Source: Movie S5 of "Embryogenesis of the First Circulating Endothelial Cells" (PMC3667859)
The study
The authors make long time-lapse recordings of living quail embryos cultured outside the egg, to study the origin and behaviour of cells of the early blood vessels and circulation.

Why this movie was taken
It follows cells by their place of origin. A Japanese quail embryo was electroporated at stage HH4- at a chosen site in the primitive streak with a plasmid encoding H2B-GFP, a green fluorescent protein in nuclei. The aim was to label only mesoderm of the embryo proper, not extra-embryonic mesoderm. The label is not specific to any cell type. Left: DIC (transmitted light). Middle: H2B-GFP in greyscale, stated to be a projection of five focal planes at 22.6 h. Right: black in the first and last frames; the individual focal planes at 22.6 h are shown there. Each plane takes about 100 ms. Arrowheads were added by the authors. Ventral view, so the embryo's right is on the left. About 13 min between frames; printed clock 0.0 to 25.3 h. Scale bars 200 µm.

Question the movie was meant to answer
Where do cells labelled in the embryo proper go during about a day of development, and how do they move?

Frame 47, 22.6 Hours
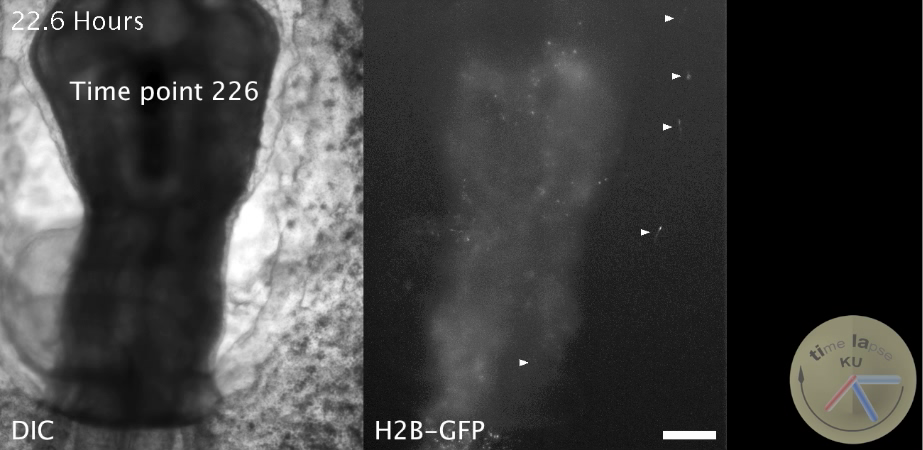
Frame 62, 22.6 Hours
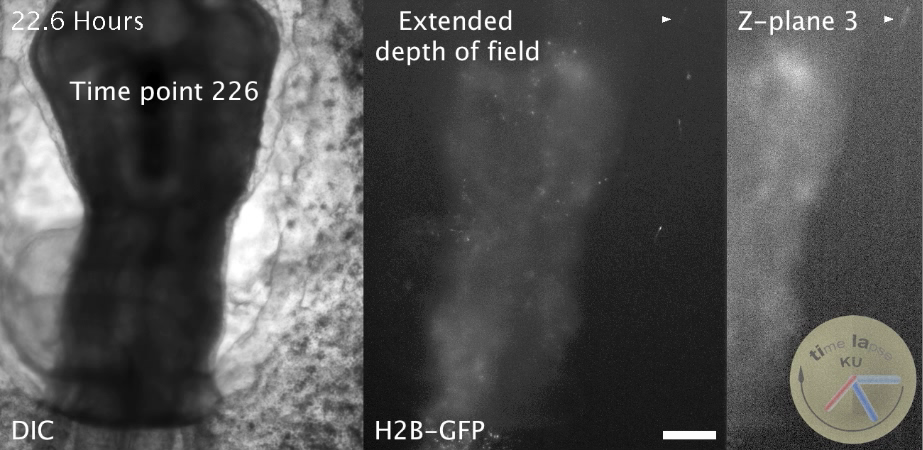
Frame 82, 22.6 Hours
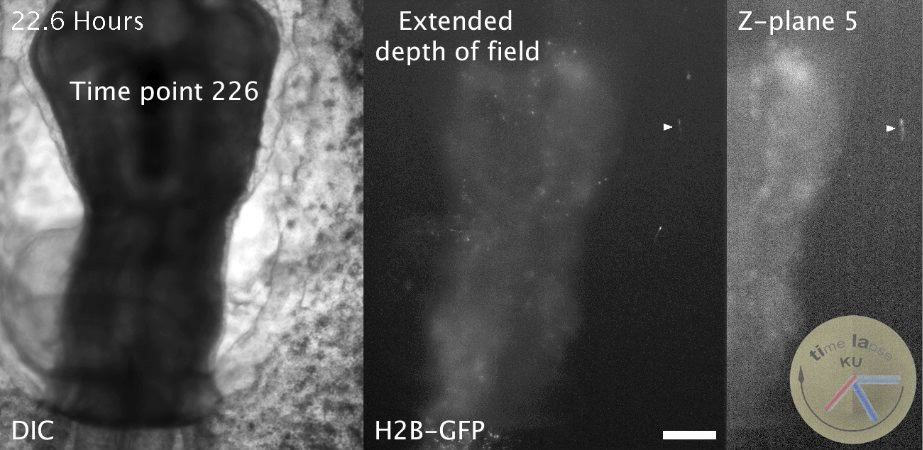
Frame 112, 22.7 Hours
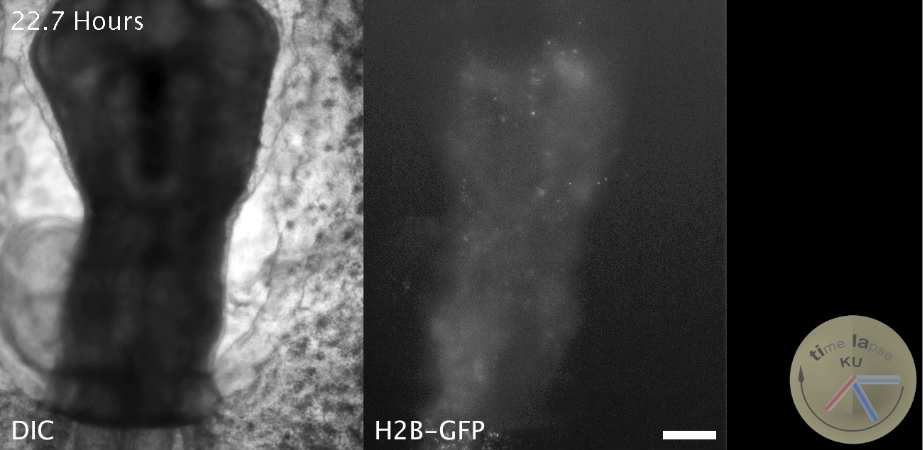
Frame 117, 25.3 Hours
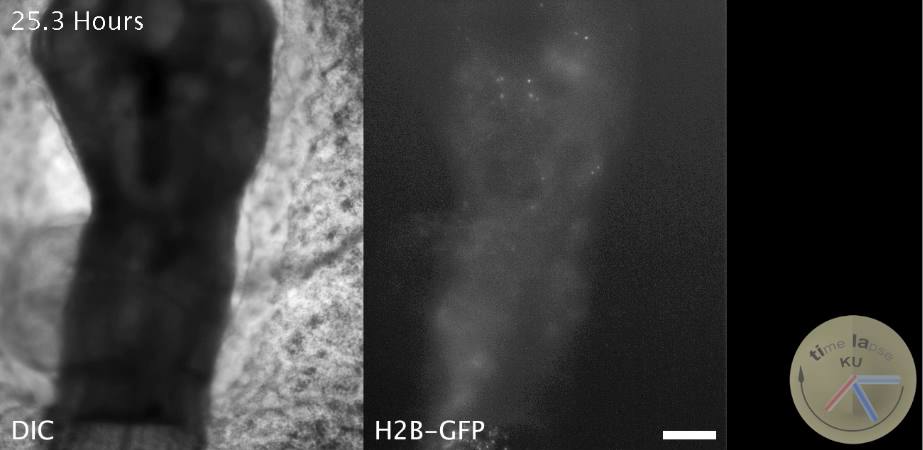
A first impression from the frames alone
Step length grows about threefold while streak length hardly changes. Frames: steps grow from roughly 200 to 400 and then about 670-720 µm, yet the measured streaks stay near 80 µm and plane 4 is compact. Inference: if exposure and plane interval were constant, streak length should scale with step. The last steps also imply several mm/s, which seems fast for newly started flow. Planes may be spaced by more than 100 ms, each exposure may catch a different beat phase, or plane 7 may hold a second cell.

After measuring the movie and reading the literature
Gaps between cell streaks suggest camera dead time
In one pass of what is probably a single fluorescent cell along a quail embryo vein, short streaks are separated by much longer gaps, most simply because the camera was blind for most of the time between focal planes while the flow speeded up and slowed down.

The plane times, true exposure and heartbeat of this embryo are not available, so what follows measures one passage and infers its cause.

Late in the recording a labelled cell is swept along a vein beside the quail embryo's head. The authors show five focal planes from one time point. The first reader noticed that the jumps between planes grow while the motion streaks do not. The repeated movie frames are exact copies, so the evidence is five still pictures and four steps.

The jumps are real. Fitted paths are 79, 33, 79, 68 and 122 µm, and steps are 221, 208, 403 and 684 µm. The streaks are therefore not constant, although they grow less than the steps. Artificial steady streaks placed in the same images are recovered at the right length.

The useful fact is the gap. In 4 of 4 steps, or 3 of 3 without the doubtful last plane, one streak ends 153 to 628 µm before the next begins. One cell exposed for 100 ms every 100 ms would leave streaks that join. The paper gives about 100 ms for both the exposure and the acquisition of each plane. Keeping the exposure, the real spacing is inferred to be about 0.4 to 0.7 s. At 0.5 s, speeds become 0.4 to 1.4 mm/s, near the paper's 1 mm/s and the upper chick values.

The flow also seems to beat. Light is uneven along 4 of 5 streaks, more than in the steady controls, and plane 4 is reversed relative to planes 5 to 7. A fading lamp would not reverse. Chick heart rates at this age give beats of 0.55 to 1.25 s, so planes could catch different phases. Plane 3 fits steady motion, and defocus along a streak was not excluded.

Some measurements went against a single cell. Light in planes 3 to 6 is only roughly constant, and plane 7 has about half, with a streak tilted against the incoming step. It may be a second cell, or the same cell dimmed by tissue as it turns into the heart inflow. The strip is otherwise without detections in 17 frames, but that detector missed the dimmest streak.

Movie S4 has two similar streaks, but no single planes, so the steps could not be repeated. None of the six figures opened shows this track. The first reader's suspicion about plane spacing and beat phase is the best reading. It corrects the timing of one movie; pulsatile early avian flow is already known.

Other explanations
1. Uneven plane intervals alone explain the growing steps. For: no timestamps; ratios rise from 3.7 to 7.2. Against: streak lengths and light polarity also differ, which intervals cannot cause. ~15%.
2. Exposure of ~14-27 ms at a true 100 ms spacing, flow 2-7 mm/s. For: would also make gaps. Against: stated exposure ~100 ms; speeds above the range in a check. ~7%. It shares the core result that exposure and interval differ.
3. Plane 7 is a second cell. For: flux 8.9 SE low, streak tilted +24° while the incoming step runs at -42°, under the dense body. Against: dimming by tissue and a turn into the inflow would do the same. ~40%. Removes the largest step but leaves 3 of 3 gaps.
4. Planes 3-6 also hold more than one cell. For: flux only roughly constant, detector insensitive to dim cells. Against: ordered positions, similar flux, strip otherwise without detections. ~7%.
5. Real downstream acceleration contributes. For: mean adjacent streak rises with step. Against: planes 3, 5, 6 streaks are 79, 79, 68 µm, no rise. ~30%, as sole cause under 5%.
6. Noise, registration or display artefact. Against: SNR 6.7-21.9, matched scale, injected controls. ~1%.

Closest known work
PMC4019654 (opened by passages) is nearest: micro-PIV in yolk sacs of seven chick embryos, HH13+ to 17+, time-averaged 1 µm/s to 1 mm/s, vessels with strong and weak pulsation, heart rates 48-109 per min. Same pulsatile early avian flow; differs in species, vessel and method.
PMC3667859 (source, opened by passages): same streaks and path; no step or streak measurement, no mention of the conflict.
PMC7478591 (opened by passages): quail yolk-sac flow at 250 frames/s over two cardiac cycles, about two seconds; different question.
PMC3195083 (title and opening only): origin of circulating endothelial cells.
Left as new: only a correction to how this movie's plane timing should be read.

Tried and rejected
Threshold lengths replaced by a blurred-line fit, because they mix blur and brightness. First flux boxes held arrowheads in planes 5 and 6; redone, where plane 7 was too noisy (1384±1050). S1 streak sizes and S4 line sums not used: missing frames and dense cells; drawn circle in the sums. A decaying lamp as cause of all bright ends rejected, since plane 4 is reversed beyond steady controls. Search for microscope timing found nothing useful.

